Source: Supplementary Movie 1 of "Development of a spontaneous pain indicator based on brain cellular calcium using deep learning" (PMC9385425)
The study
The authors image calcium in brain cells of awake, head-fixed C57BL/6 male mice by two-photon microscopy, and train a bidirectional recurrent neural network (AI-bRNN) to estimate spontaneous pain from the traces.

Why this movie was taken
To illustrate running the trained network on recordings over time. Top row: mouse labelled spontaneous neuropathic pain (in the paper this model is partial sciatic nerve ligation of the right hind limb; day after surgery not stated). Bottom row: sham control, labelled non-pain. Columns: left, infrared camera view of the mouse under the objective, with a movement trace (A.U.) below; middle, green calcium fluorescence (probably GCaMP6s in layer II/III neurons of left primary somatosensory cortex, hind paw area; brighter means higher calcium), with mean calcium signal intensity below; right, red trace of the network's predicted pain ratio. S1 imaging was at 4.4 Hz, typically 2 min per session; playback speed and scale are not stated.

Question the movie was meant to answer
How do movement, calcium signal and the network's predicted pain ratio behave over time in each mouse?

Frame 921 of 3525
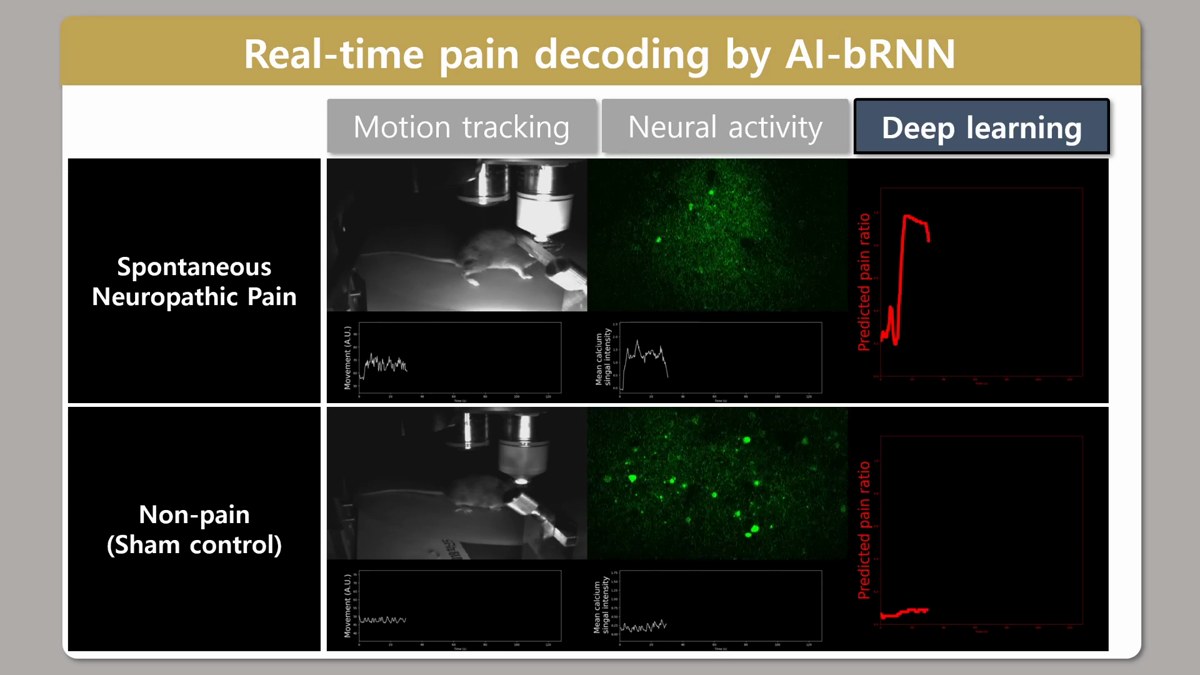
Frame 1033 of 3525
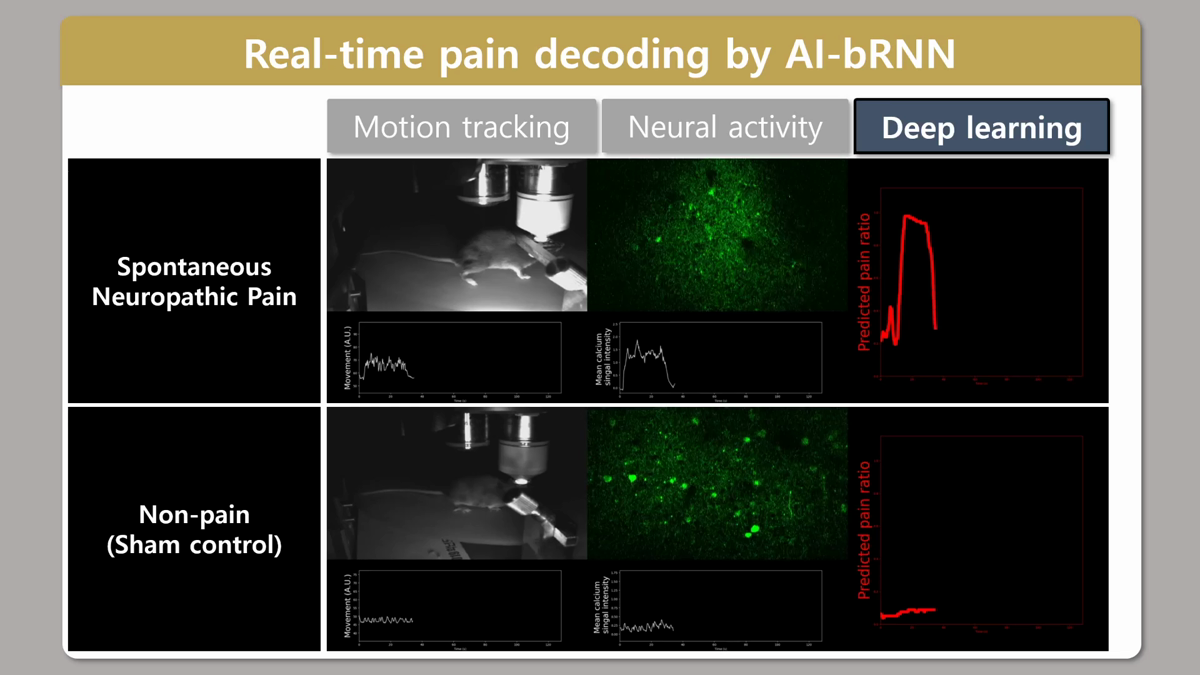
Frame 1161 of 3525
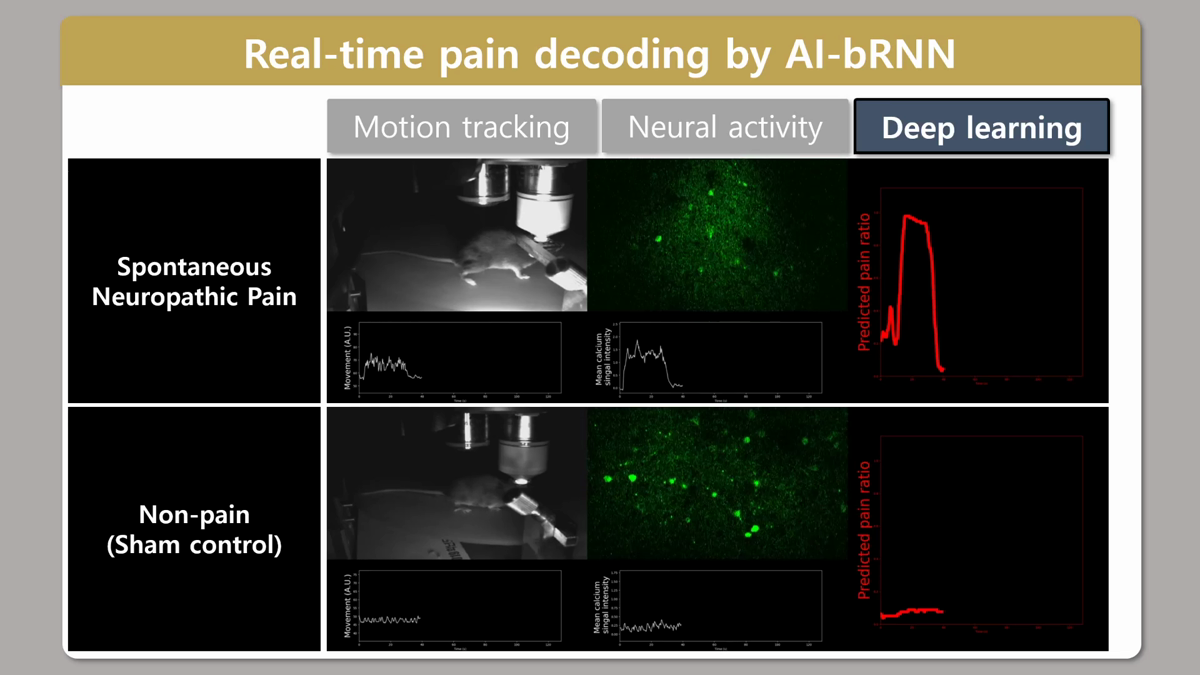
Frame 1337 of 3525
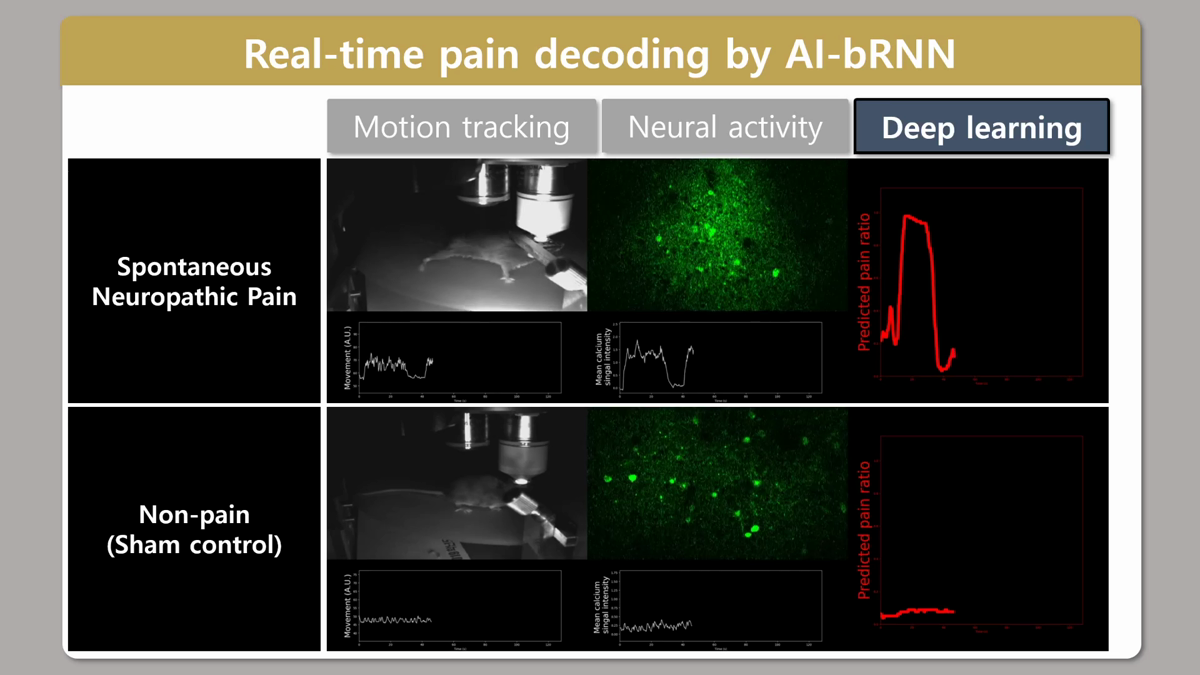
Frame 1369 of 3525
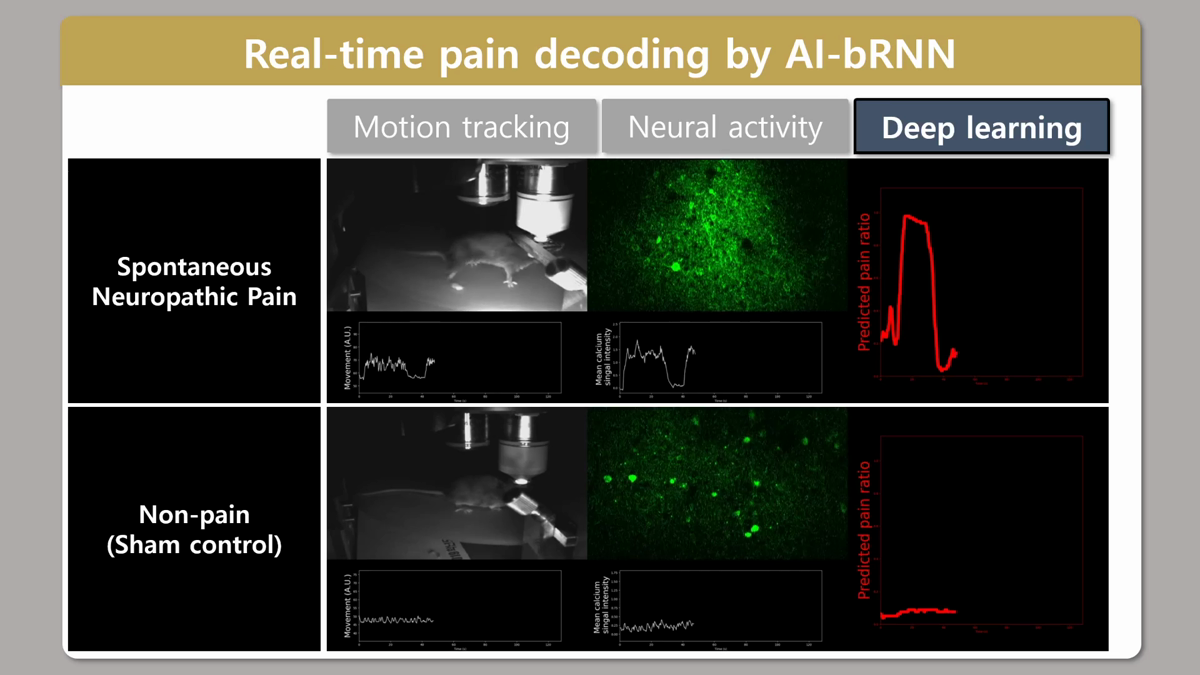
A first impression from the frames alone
Falling S1 calcium is followed by score changes of opposite sign. Frames show calcium falling to near zero four times. The score collapses around the first fall (921-1161), climbs to nearly 1.0 during the second (1585-1849), only dips and recovers after the third (2303-2503), and leaps from about 0.1 to about 0.95 at the fourth (3104-3204). A fixed lag or simple integration of mean calcium would give the same sign each time. Inference: the score depends on something the mean hides, such as which cells fire or their temporal pattern, or on a state carried inside the network. It could also reflect normalisation or the use of later data.

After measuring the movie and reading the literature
Pain score flips cannot be read as drawn
In one nerve-injured mouse the drawn pain score falls, rises, barely dips and rises at four drops in plotted brain calcium, but the published network judges roughly two-minute stretches and the fluorescence shown does not match its own trace, so the flips cannot be taken as opposite brain responses to the same event.

What cannot be settled comes first. To learn why the score changes, one would need to run the network on these traces with known window times. Neither is available, so every cause below is inference.

What is seen: one nerve-injured mouse walks in four bouts, and its plotted S1 calcium rises and falls with them (r = 0.91). At the four calcium falls the score goes down once (0.96 to 0.09), up twice (0.18 to 0.99; 0.12 to 0.95) and once shows only a dip to 0.88. Rises in calcium are equally inconsistent. Similar calcium values go with opposite scores, so the score is not an instantaneous read-out of the plotted mean. Fixed lags and short linear filters also did poorly, but four events make that a weak test.

This does not show cortex responding in opposite ways. The published network takes 497 frames, about 113 s, reads them in both directions and was trained with one label per sequence. Fig. 2f plots its output for windows from 0-2 to 2-4 min. Only about seven such windows fit in the 128 s drawn. I therefore infer that each score point draws on long stretches of calcium, some outside the drawn axis, and put this at about 50%. One of ten PSL rows in Fig. 2f looks like the movie score (by-eye r = 0.69), but it was picked by eye and does not match throughout. Swings of 0.8 in 6-8 s are also abrupt for windows that overlap by 98%. Supplementary Fig. 2 counts against a need for cell identity: testing on the average works nearly as well.

A second fact weakens any cellular reading. The image does not show what its trace reports. Of 60 bright spots, 1, 50, 48 and 1 are active in episodes 1 to 4, though the trace is high in all four. Correlation is 0.40 in the nerve-injured mouse and -0.07 in the sham. The method does find events where they are visible, and camera motion agrees with the calcium trace at 0.93 and 0.79, so the image is the odd panel out. Why is unknown: another segment, another speed or another recording are all possible.

The source paper already says that the score is not correlated with calcium or movement, and the authors later called this network a black box. What is left as new is a description of four events in one mouse and a display mismatch. I rate the reversals real as drawn, their biological reading unsupported, and their interest low.

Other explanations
1. Information hidden by the mean (cell composition, temporal pattern): about 20%. For: the network is tested on single ROIs; plotted mean at one instant cannot give the score. Against: testing on the average performed almost as well in Supplementary Fig. 2 (AUC 0.94 against 0.95 formalin, 0.76 against 0.77 capsaicin, 0.85 against 0.89 CFA), so single-cell identity is not needed between sessions. Untestable within this movie because image and trace disagree.
2. Panels assembled from different recordings or segments, score included: about 15%. For: image and trace disagree in 2 of 2 mice; the best of all shifts and stretches (0.25-3x) reaches only 0.56 in the nerve-injured mouse and 0.71 in the sham at an implausible 0.4x. Against: camera, movement and calcium traces agree, so the fault may be confined to the image panel.
3. State carried forward inside the network: about 10%. The method is recurrent, so possible; not separable from the window effect here.
4. Genuine pain state flipping independently of movement-linked calcium: under 5%; no independent pain behaviour is shown.
5. Instantaneous read-out of mean calcium: contradicted (1.38 with score 0.96 at 21 s, 1.77 with 0.18 at 48 s). Fixed lag or short linear filter: disfavoured, but with four events this is a weak test.
6. Digitising noise: excluded for the large changes (0.8-0.9); the third dip is only about 0.09.

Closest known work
Nearest: PMC9385425 (source, opened in full). Same score, already said to be separate from mean calcium and movement, with windowed time courses in Fig. 2f. Left as new: only the event-aligned description of four falls in one mouse and the image-trace mismatch, neither of which is a biological finding.
PMC10915002 (opened, passages): same group, 2024; calls the earlier network a black box that could not say which calcium features matter, separates moving from stationary periods, and admits doubt whether classification detects pain or artefacts. No event-aligned score in the passages read.
PMC9974100 (opened, passages): S1 synchrony in orofacial spontaneous pain; no such network in the passages read.
PMC6565743 (search abstract only): barrel cortex activity rises with running, like the calcium trace here.

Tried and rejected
Fixed lag: best r +0.35 at 18 s and -0.52 at 32 s, in keeping with the roughly 30-s episode spacing. Linear filters of mean calcium up to +/-30 s: in-sample R2 0.39 or less, held-out negative. Score-tip steps of 1.27 s: exactly 2 pixels, probably colour subsampling, not used. Image as a shifted or stretched copy of the trace: not found.
Own errors corrected: a check crashed on rows below the image; checks measured only the lower part of the image and camera panels. A check repeated the image test over the whole panels with the same result (nerve-injured r 0.38 to 0.40, sham 0.08 to -0.07).

